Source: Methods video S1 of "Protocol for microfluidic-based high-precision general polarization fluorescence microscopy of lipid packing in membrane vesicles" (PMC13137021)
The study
A methods paper with no cells. The authors make giant unilamellar vesicles (GUVs, synthetic lipid-bilayer spheres) by electroformation, load them into a PDMS microfluidic chip, and measure membrane lipid packing with a polarity-sensitive dye. Each chip channel contains traps built from posts, with 10 µm gaps between posts.

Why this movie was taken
It accompanies the loading step, when GUV suspension is drawn from the inlet reservoir through the chip by a syringe pump (protocol setting 1 µL/min). Single-panel confocal time-lapse, 561 nm excitation. Red is membrane fluorescence; the protocol labels GUVs with NR12A. The lipid mixture (pure POPC or POPC/cholesterol 70:30) is not stated for this movie. The faint rectangular outlines are probably the trap's posts, but no label says so. Field of view 400 µm, 1 µm pixels, scale bar 50 µm. Exported at 10 fps; the real interval between frames is not stated and no clock is printed.

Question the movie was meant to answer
How do GUVs behave in the trap region while the suspension flows through the chip: where do they go, how do they move, and do their number or shape change?

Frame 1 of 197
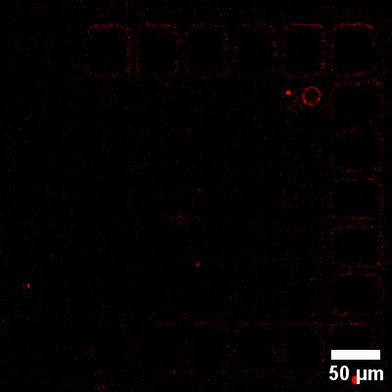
The system is a synthetic one: giant unilamellar vesicles, each a single fluid lipid bilayer closed around aqueous solution, carried by flow into a microfluidic trap. NR12A, a Nile Red derivative, is known to sit in the outer leaflet and fluoresce strongly in lipid but weakly in water, so an in-focus vesicle appears as a thin ring around a dark lumen. Its emission spectrum reports lipid packing, but this single-excitation movie shows only where membrane is.

The faint outlines, probably posts, line three sides of a chamber that is open on the fourth. Fluid should drain through the roughly 10 µm gaps while larger vesicles are held back. A bilayer bends easily but stretches only a few percent before rupturing, so passing a narrow gap requires spare membrane area or loss of volume. The movie tests whether vesicles collect, deform, escape or burst.

For now the trap is almost empty. One round GUV, about 20 µm across and twice the gap width, lies inside one corner near the posts, with no visible deformation. A compact bright spot beside it is probably a small vesicle or lipid aggregate; a few dimmer spots and a hazy patch may be small or out-of-focus lipid. One frame cannot show whether the GUV is held or drifting.

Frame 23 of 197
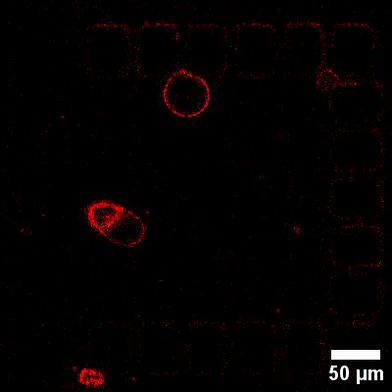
Flow is now sorting lipid particles by size. The 20 µm GUV drifted into the corner and stopped where two rows of posts meet, which answers the earlier question: it was still moving. Its compact companion disappeared from the chamber and a similar spot appeared at the far end of the corner gap, so it probably passed through. The lodged GUV's ring has since blurred into a hazy patch, through defocus, deformation or collapse; these frames cannot separate them.

A GUV about 46 µm across then arrived and stayed against a gap in an adjacent row. Its bilayer is round except for a small nub at the gap, probably drawn in by the pressure drop, as in micropipette aspiration.

A joined pair has just entered from the open side: a bright, thick-walled body, probably multilamellar or nested vesicles, against a thinner-walled vesicle. Motion during scanning may distort their shape. Another bright lipid mass lies outside the chamber, possibly bypassing it.

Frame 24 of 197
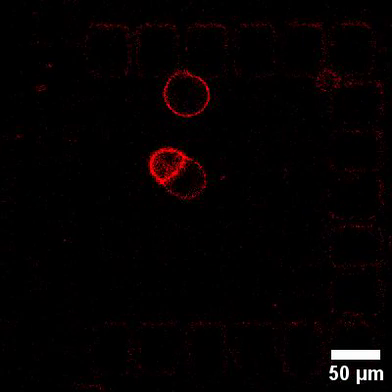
Flow is carrying the joined pair deeper into the chamber, about 80 µm in one frame, toward the row where the large GUV is held. Fluid is probably draining through gaps in that row and drawing the pair along, although the unknown frame interval rules out a speed.

The two bodies stay attached and keep nearly the same orientation, so there is no sign that shear is separating or turning them. Their contact is now a clear, nearly straight wall, suggesting adhering membranes flattened together; hemifusion would look similar at this resolution. The contact wall persists and the two compartments remain distinct, which argues against full fusion. The bright body looks rounder with more signal inside, from nested membrane or a different optical section.

The 46 µm GUV has not moved and keeps its small nub at the gap, which supports stable trapping without rupture or escape. The lipid mass outside the chamber has almost vanished from view, probably swept past or out of focus.

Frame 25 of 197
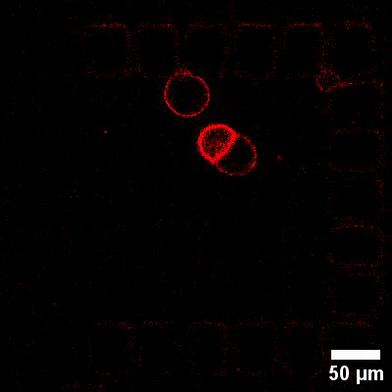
Flow is carrying the joined pair past the trapped GUV rather than into it, which refines my last note: its path now runs mostly along that row of posts, toward the closed end of the chamber. The pair moved about 55 µm, less than the 80 µm before, so it has probably entered slower fluid, if frames are evenly spaced. A dim lipid speck just ahead shifted by a similar distance in nearly the same direction, which suggests that both are simply following the local current. The trapped GUV probably obstructs its own gap, sending fluid toward open ones.

The pair keeps its orientation, and about 16 µm of fluid separates it from the trapped GUV, so no contact is seen. Its shared wall stays nearly flat, consistent with little pressure difference between the compartments, though stiff multilamellar membrane could also resist bulging.

The trapped GUV stays round with its nub unchanged, so the passing pair has not dislodged it.

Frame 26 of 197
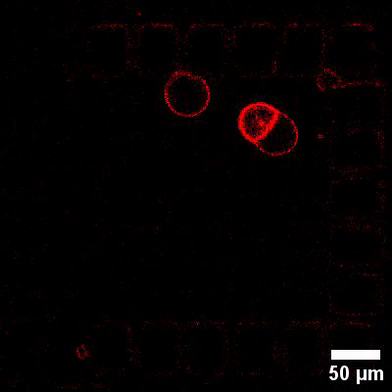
Flow is sweeping the joined pair toward the corner where the first GUV lodged. Both the pair and the lipid speck ahead of it moved about 47 µm in the same direction. Such a close match between bodies of very different size strengthens the case for passive transport. The step is again shorter (80, 55, then 47 µm), consistent with slowing near the closed end if frames are evenly spaced.

The pair still does not turn, and the two compartments remain separate. Their outer outlines meet more smoothly and the contact wall bows slightly toward the thin-walled vesicle; this could mean wider adhesion, but a shifted optical section could look the same.

The corner GUV shows a faint loop around a darker interior, pointed toward the gap, which favours a deformed vesicle over full collapse. A faint line beyond it may be drawn-out membrane or a post edge. The 46 µm GUV stays trapped. A new vesicle, roughly 13 µm across, appears outside the chamber beside the opposite row, possibly bypassing it.

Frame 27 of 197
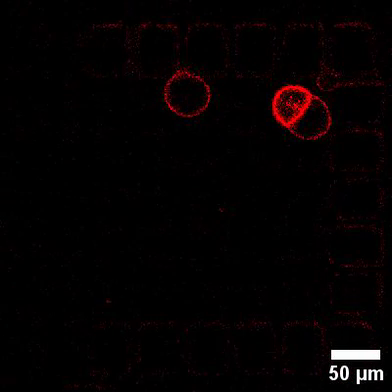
Flow has brought the joined pair to the closed end of the chamber. Its thin-walled vesicle now reaches the inner edge of the end row near a gap, and both compartments come within roughly 10 µm of the corner GUV. The step is about 38 µm, continuing the decline (80, 55, 47, 38 µm), as expected if fluid drains through the gaps on the way. One frame cannot show whether the pair has been caught. The leading membrane remains smoothly rounded, with no visible tongue in the gap.

The pair still has not turned or separated. Its contact wall looks straighter again, so the bowing in my last note was probably a change of optical section or a small fluctuation, not wider adhesion.

The speck ahead has vanished, probably through a gap or out of focus. The corner GUV's faint loop persists, further supporting a surviving, deformed vesicle, and the 46 µm GUV stays trapped. The small vesicle outside is no longer visible, consistent with bypass or defocus.

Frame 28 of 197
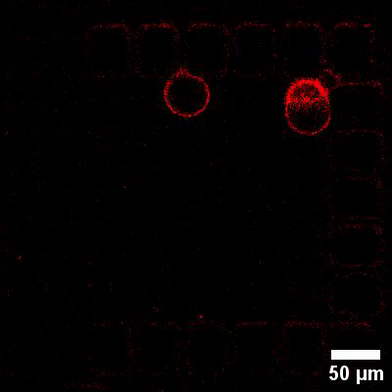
The end of the trap is stopping the joined pair and turning it. Its center shifts only about 9 µm (38 before), while its long axis swings by roughly 50°, the first clear rotation in its passage. The thin-walled vesicle stays beside the end row as the bright body swings round to meet the corner GUV. Probably contact with the post holds one side while fluid draining near the corner pulls the other.

The corner GUV's faint loop sits a few micrometers farther toward its gap, perhaps pushed by the pair or by a rise in pressure as the pair restricts the drain.

The pair's outline is now a smooth capsule without a cleft, and its contact wall has become a diffuse band. A wall tilted out of the optical plane, or motion during scanning, would explain this; partial fusion cannot be excluded. The strong contrast between bright and thin membranes argues against complete mixing. The 46 µm GUV stays trapped, with its nub at the gap.

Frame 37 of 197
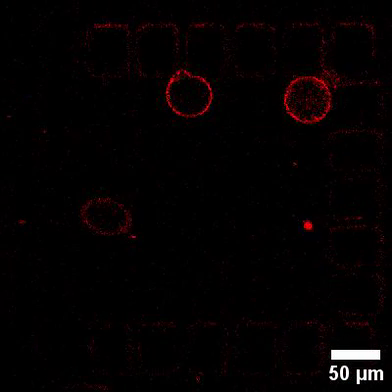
The end of the trap holds the joined pair, which settled there and changed from a 57 by 45 µm capsule to a round profile about 48 µm across. The pair probably kept tipping until its long axis pointed out of the optical plane. Bright membrane signal first spread over the lumen, then fell to about a third by frame 36, leaving a thin wall of about the brightness of the thin-walled vesicle's. The section therefore probably now cuts that vesicle, with the bright body above or below it. Fusion remains possible, because a merged vesicle of similar volume would be nearly this wide.

The corner GUV's loop has blurred into haze again, through defocus or compression. The neighbouring GUV stays trapped, and its nub now shows a thin outline, consistent with membrane drawn into the gap or a small attached vesicle.

Flow through the open gaps continues: a compact lipid particle has reached about 20 µm from the end row, and a thin-walled GUV enters from the open side. Its oval outline, about 51 by 38 µm, may reflect spare membrane area or motion during scanning.

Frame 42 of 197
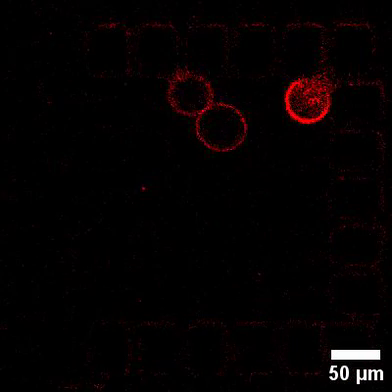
The trapped GUV, plugging its own gap, acts as an obstacle that the newcomer must go around. The thin-walled GUV came in fast, slowed sharply on touching it (steps of about 73, 32, then 12 µm), then crept around the side away from the posts and sped up again (17, then 28 µm), probably pulled by drainage through gaps farther along. The two lumens stay separate, and the contact moves around both membranes, so fusion or firm adhesion is unlikely. The newcomer is now nearly round, so its earlier oval was probably mostly scanning distortion.

In the corner, the wall stayed thin and its lumen dark until frame 40; by frame 42 a wall about twice as bright, with membrane inside, had taken its place. Two such different walls at one site suggest that the thin and bright vesicles still lie one over the other, which favours a tipped pair over fusion.

The trapped GUV holds its place, but its ring and nub blurred in the same two frames. Contact may have shifted it in height, though a small focus change would explain both events. The compact particle has left the end row, probably through a gap.

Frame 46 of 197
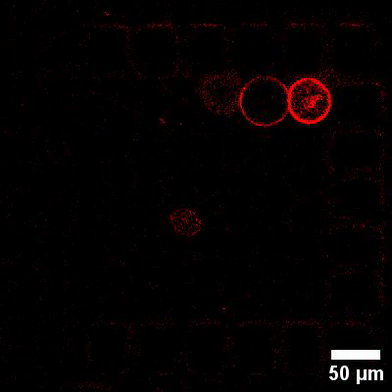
The large GUV long held at its gap has come loose, which corrects my reading of stable trapping: its plug was reversible. It stayed almost still at first, then moved about 32 µm along the post row toward the next gap, probably because the newcomer's contact and shifting drainage pulled its nub free. Its ring is intact in extent but blurred, so it probably also changed height. It kept close to the newcomer, which suggests weak adhesion or shared flow. It moved farther than the newcomer in the last step, so simple towing is not enough.

The newcomer slowed (about 23, 12, 13, then 6 µm) and now touches the corner body, forming a row of three with separate lumens. The corner body's bright ring is now complete around internal membrane, favouring a nested vesicle back in focus over complete mixing.

Drainage continues: a speck passed beneath the row toward the end posts before disappearing. A new, roughly 30 µm lipid body has entered, its filled, grainy profile probably a section near a vesicle's cap.

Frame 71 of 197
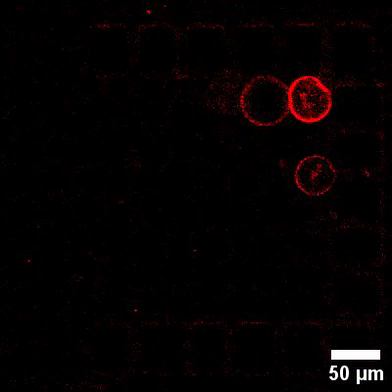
The trap is filling gap by gap. The loosened GUV has lodged again: its ring came back into focus twice (frames 51-53 and 58-64), with a new membrane nub pointing into the next gap, about 50 µm along the row, and a flattened side against the newcomer. The gap it left drew in a vesicle roughly 10 µm wide (frames 46-49), which sat in the mouth as a small cup-shaped ring and faded after frame 56, through the gap or out of focus.

The 30 µm lipid body went straight to an end-row gap and stayed there as haze. That haze and the loosened GUV's ring brighten and fade together, and the newcomer and corner body blur when they are sharpest (frame 58). Both are therefore probably held at another height, and their present fading is more likely focus than loss.

A GUV about 40 µm across then crossed the chamber and stopped at a neighbouring gap (frames 61-66). It is round, with no visible tongue, and keeps its internal membrane. The lumens in the row of three stay separate, so prolonged contact has not produced visible fusion. The corner body looks flattened toward the corner. Compact particles keep arriving without accumulating, so drainage continues.

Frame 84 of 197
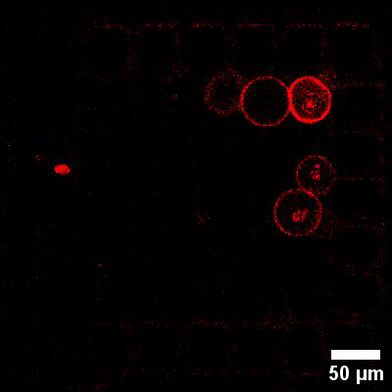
Trapped vesicles are now beginning to stop later ones. A GUV about 49 µm across, carrying internal membrane, crossed the chamber quickly and then stayed put against the 40 µm GUV. It rests roughly 10 µm short of the end row, beside the faint haze of the 30 µm body, and is probably wedged between the two. The persisting haze favours a defocused survivor over the loss I had allowed. Both GUVs remain nearly round with separate lumens, so contact has caused no visible fusion or bursting.

Their internal membrane changes shape and orientation while the outer rings stay still, so it is probably mobile within the lumen, perhaps stirred by shear transmitted through the fluid bilayer.

In the row of three, the corner body's flattened side has rounded again, so that flattening was reversible or a sectioning effect. An oval vesicle headed toward the opposite, emptier corner, where a similar faint body appeared before fading; this fits flow shifting to open gaps. A compact, bright lipid body is now entering.

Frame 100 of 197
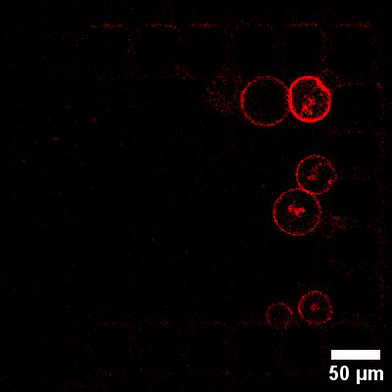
The trap is now filling along the row opposite the first three GUVs, where drainage probably still draws vesicles. The oval vesicle seen there earlier had faded to a trace by frame 87, and a second vesicle then settled at the same gap (frames 87-89). The first had therefore left the mouth, by passing through, changing height or collapsing. The second, about 27 µm across, has sharpened into a ring and stayed. A third, about 35 µm across with internal membrane, entered as an oval, brushed past it and settled nearer the corner without dislodging it (frames 92-95). Both look nearly round.

The other GUVs stay put with separate lumens, while membrane inside the touching pair keeps rearranging. A ring about 10 µm across appeared beside the pair (frame 86), and from about frame 89 a small loop sits in the gap that the 30 µm body covers. It is probably that small vesicle, drawn in and held, though membrane pulled from the 30 µm body would look similar. The corner body is flattened toward the corner again. The loosened GUV has faded to haze, probably from defocus, though loss is possible. Compact particles still pass without accumulating.

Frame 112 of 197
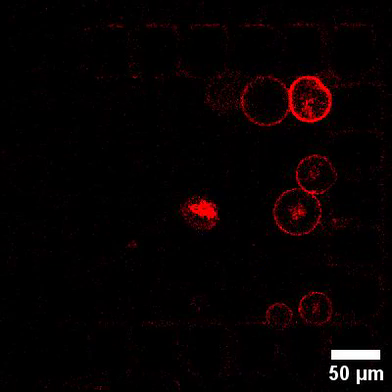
Flow still drains through the partly filled trap, carrying small lipid particles past vesicles that stay where they lodged. Compact particles came and went throughout, and one reached the end row between the touching pair and the two newest GUVs, probably inside a gap. This suggests that some end-row drains remain open.

A new lipid body, about 38 µm across, has just been swept into mid-chamber, some 55 µm short of the touching pair. Its filled profile with a bright, off-centre mass suggests a vesicle packed with membrane, sectioned near its cap, though a lipid aggregate is possible.

Membrane inside the touching pair is moving in a repeating cycle while the outer rings hold still. In the 49 µm GUV, similar patterns return about every 12 frames, including a small loop of about 10 µm; in the 40 µm GUV, about every six. A regular cycle is expected if fluid shearing past the membrane drives steady circulation inside, and is not expected of thermal motion alone. The corner body's internal membrane drifts without a clear cycle. The loosened GUV's haze persists in place, favouring defocus over loss. No trapped vesicle visibly fused, burst or escaped.

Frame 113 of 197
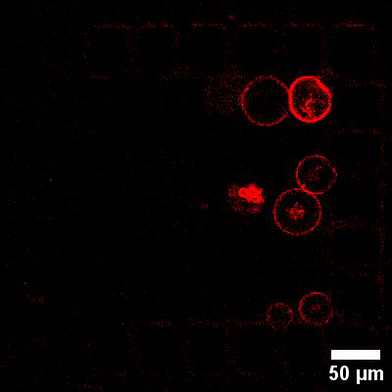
Flow is carrying the membrane-packed body toward the touching pair, but on a slanting path that leads partly toward the open space between that pair and the corner body. It moved about 50 µm in one frame and is now roughly 12 µm from the 49 µm GUV, with no contact yet. This path suggests that an end-row gap between the two groups still drains, with the pair acting as an obstacle that deflects fluid around it.

The bright mass stays off-centre toward the leading side, and its dim surround travels with it. This favours dense lipid enclosed in or attached to a vesicle over a bare aggregate, though out-of-focus signal could also make such a halo. It shows no clear rotation.

The trapped GUVs do not shift as it approaches. A bright spot has appeared in the cleft where the touching pair meets, perhaps a small lipid particle lodged there or internal membrane near the contact; one frame cannot tell. Both outer rings remain complete, so this is not evidence of fusion.

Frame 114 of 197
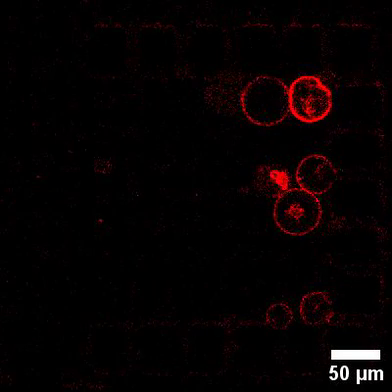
The membrane-packed body is slowing as it reaches the touching pair. It moved about 32 µm (50 before), still slanting toward the open space beyond the 40 µm GUV. Its bright mass now lies against or just short of the 49 µm GUV's membrane near the cleft. Crowding and hydrodynamic drag near the GUVs would slow it, if frames are evenly spaced, but capture is not yet shown.

The mass has become narrower and tapers toward the cleft, while its dim surround trails behind. It has probably turned within or along with its vesicle, though a different optical section could also change its shape. Neither GUV shifts or dents.

The bright spot in the cleft has gone, so it was probably a passing particle or membrane briefly in focus rather than something firmly lodged. The corner body's flattened side now shows a slight inward kink, which favours a compliant membrane locally pressed or folded, without visible rupture. Dim specks upstream show that lipid is still arriving.

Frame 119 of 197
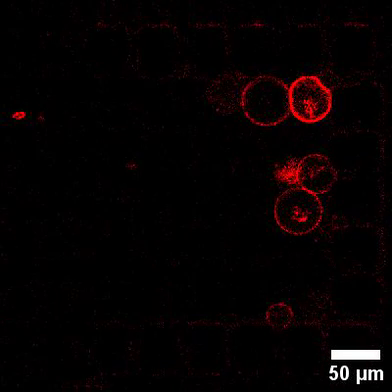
The touching GUV pair has caught the membrane-packed body on its upstream side. The body reached the notch against the 40 µm GUV within one frame and has stayed there, so it did not follow the path toward open space that I had suggested. Its bright mass keeps spreading and compacting, probably because loose membrane is being turned through the optical plane by flow still squeezing past. Both GUVs keep complete rings and barely shift, so there is no sign of fusion.

At almost the same moment, the 35 µm GUV near the opposite corner turned from a ring into haze. A bright spot had appeared where it met the gap one frame earlier, perhaps a particle or membrane drawn in. Its 27 µm neighbour stays sharp, so a general focus shift is unlikely. A faint haze of similar size has stayed in its place, which favours a change of height over passage through the gap; collapse remains possible. Redirected flow could link the two events, but this is a guess.

The corner body's inward kink persists, favouring a real indentation or fold. A compact lipid body about 15 µm long is now entering.

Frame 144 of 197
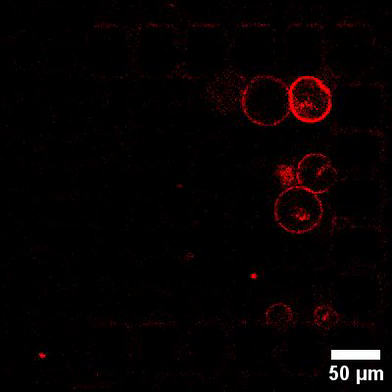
A small vesicle has squeezed out of the trap while a larger one lodges. A ring about 16 µm across came up to an open end-row gap beyond the touching pair (frame 123), lengthened along the gap at its mouth (124) and reached the gap's far end one frame later (125). It is about one and a half times the gap width, so passage probably took spare membrane area or some lost volume. Trapping therefore depends on size, not only on open gaps.

Another body entered at frame 125, reached the emptier corner by frame 127 and resolved into a ring roughly 24 µm across with internal membrane, which has stayed. The haze of the faded 35 µm GUV was there before it and remains beside it. The new ring is therefore a separate vesicle, and the 35 µm GUV probably survives out of focus, though a collapsed remnant is possible.

The membrane-packed body turns in its notch with a clear rhythm, its mass returning to the same place about every nine frames, as expected of rolling in steady flow. Membrane in the 40 µm GUV now recurs at a similar interval, perhaps coupled by contact. The corner body remains indented, and passing specks show that drainage continues.

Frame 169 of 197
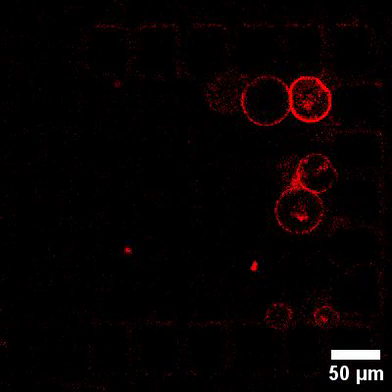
The trap still takes in an occasional vesicle, but most of it has settled into steady retention. An oval vesicle, roughly 40 by 25 µm, entered past the opposite row and crossed the chamber with shortening steps (frames 154-156). It dimmed as it slipped between the row of three and the touching pair (157), and a weak haze then stayed at the end-row posts just beyond (from 158). It was probably drawn to a gap still draining there, as I suspected earlier, and lies out of focus, though passage with some lipid left behind is possible.

The row of three, the touching pair and the opposite row barely move, and their lumens remain separate, so prolonged contact still causes no visible fusion or rupture. The corner vesicle with internal membrane has held its place.

The membrane-packed body keeps rolling: its bright mass goes from the cleft to the upstream side, along the 40 µm GUV and back to the cleft. Membrane in the 49 µm GUV keeps cycling too. In the 40 µm GUV it has instead become a strand running inward from the wall near the gap, with nearly constant direction, so it has probably become attached there and no longer turns freely.

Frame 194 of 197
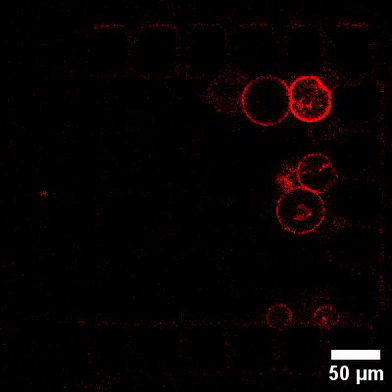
The trap remains in steady retention. Over this stretch it gains and loses no clearly resolved GUV, although small lipid particles still come and go without accumulating, so fluid is still draining. The row of three, the touching pair and the two smaller GUVs on the opposite row stay within a micrometer or two of their places, with separate lumens. Firm lodging therefore does not require every gap to be blocked.

Flow-driven motion continues within this fixed arrangement. The membrane-packed body keeps turning, though less regularly than before, and its bright mass now lies on the upstream side. Inside the 49 µm GUV, membrane still returns to similar patterns about every 12 frames, and now forms an open loop about 15 µm across, as expected of a small vesicle or folded sheet carried around by steady internal flow. The strand inside the 40 µm GUV shows no such cycle and holds its direction, supporting attachment near the gap.

The haze at the end-row posts between the two groups has persisted, which favours a lodged, out-of-focus vesicle, though it is too weak to be sure. The corner body's inward kink also remains, without rupture.

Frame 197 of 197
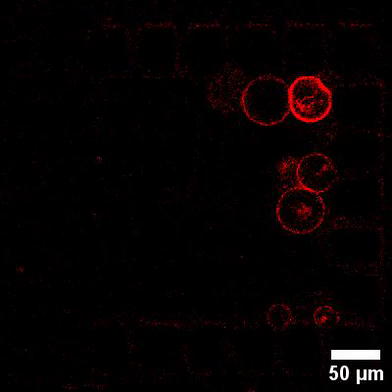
The trap ends the movie still in steady retention: the clearly resolved GUVs keep their places, rings and separate lumens, while small lipid specks keep changing upstream, as expected if flow continues. Only loose membrane visibly rearranges. The bright mass of the membrane-packed body shifts about 15 µm away from the cleft and dims, while the loop inside the 49 µm GUV becomes a compact patch. Both changes fit membrane turning through the optical plane. The corner body keeps its inward kink, now sharply outlined, and its complete bright ring shows no rupture.

Over the whole movie, flow carried GUVs toward draining gaps, where posts and earlier arrivals stopped them, so their number rose. Most stayed nearly round, and contact caused no confirmed fusion or bursting. Retention was not absolute: one GUV slipped from its gap and lodged at the next, and a 16 µm vesicle squeezed through an open gap. The hazes left by the loosened GUV and the 35 µm GUV lasted to the end, which favours survival at another height, while the vesicle that faded on the opposite row before frame 87 was not seen again.

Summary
Giant unilamellar vesicles are closed lipid bilayers that bend easily but rupture after stretching by only a few percent (PMC8564416), so flow can carry them to gaps narrower than they are and hold them there. Posts, probably those faintly outlined, line three sides of this trap, and fluid drains between them. No clock is printed, so times are frame numbers.

A 20 µm GUV drifted into a corner by frame 6, and a 46 µm GUV lodged at a gap (frames 15-17). A joined pair slowed, turned and stopped near the corner (frames 23-37). A newcomer pushed around the 46 µm GUV, which then came loose and lodged at the next gap with a new nub (frames 42-58). Later GUVs stopped at open end-row gaps, against one another and along the opposite row (frames 61-100), and a membrane-packed body was caught by two touching GUVs (frames 114-119). A 16 µm vesicle squeezed through an end-row gap (frames 123-125), and a separate 24 µm vesicle lodged in the emptier corner (frame 127). After that the arrangement was nearly steady, apart from an oval vesicle that ended as haze at the end row (frames 154-158). Small lipid particles still came and went, so drainage probably continued.

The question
The movie answers this largely. Flow carries GUVs to the posts, where gaps or earlier arrivals stop them (frames 23-27, 71, 84, 119). They move fast in open space and slow near obstacles, but without a frame interval there are no true speeds. Their number rises from one clear ring (frame 1) to three (71) and six (114 and 197), besides hazy bodies and the membrane-packed body. Most stay nearly round; nubs at gaps, the corner body's inward kink and the lengthening of the escaping vesicle are the main deformations. No fusion or bursting is confirmed. Fading often reflects height: the loosened GUV and the 35 µm GUV leave haze in place to the end, although one optical plane cannot exclude collapse. The vesicle that faded on the opposite row by frame 87 was replaced at its gap, so its fate is open.

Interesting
1. Loose membrane turns with a rhythm while outer rings stay still. Similar patterns return about every 12 frames in the 49 µm GUV (frames 82-197) and every 9 in the membrane-packed body (clearest at 116-156). The 40 µm GUV cycled too, then held a fixed strand near its gap. I am fairly confident that flow drives this, because thermal motion should not repeat regularly and the corner body's membrane shows no such cycle. Changing the pump rate should change the period, and tracer beads inside GUVs would map internal flow.

2. The corner body keeps an inward kink toward the corner (clear at 114 and 197). It may be pressed by a post or by the first GUV, which implies spare membrane area. The indentation is probably real, but its cause is uncertain. A z-stack, then reversed flow or an osmotic change, would test this.

3. The joined pair became one round profile (frames 28-37). Tipping is more likely than fusion: the wall there was thin like the partner's at frames 34-40, then twice as bright by 42. This suggests two vesicles one over the other, brought into view by a shift of focus or height. Fast z-stacks, or pairs with different membrane dyes and contents-mixing reporters, would decide.

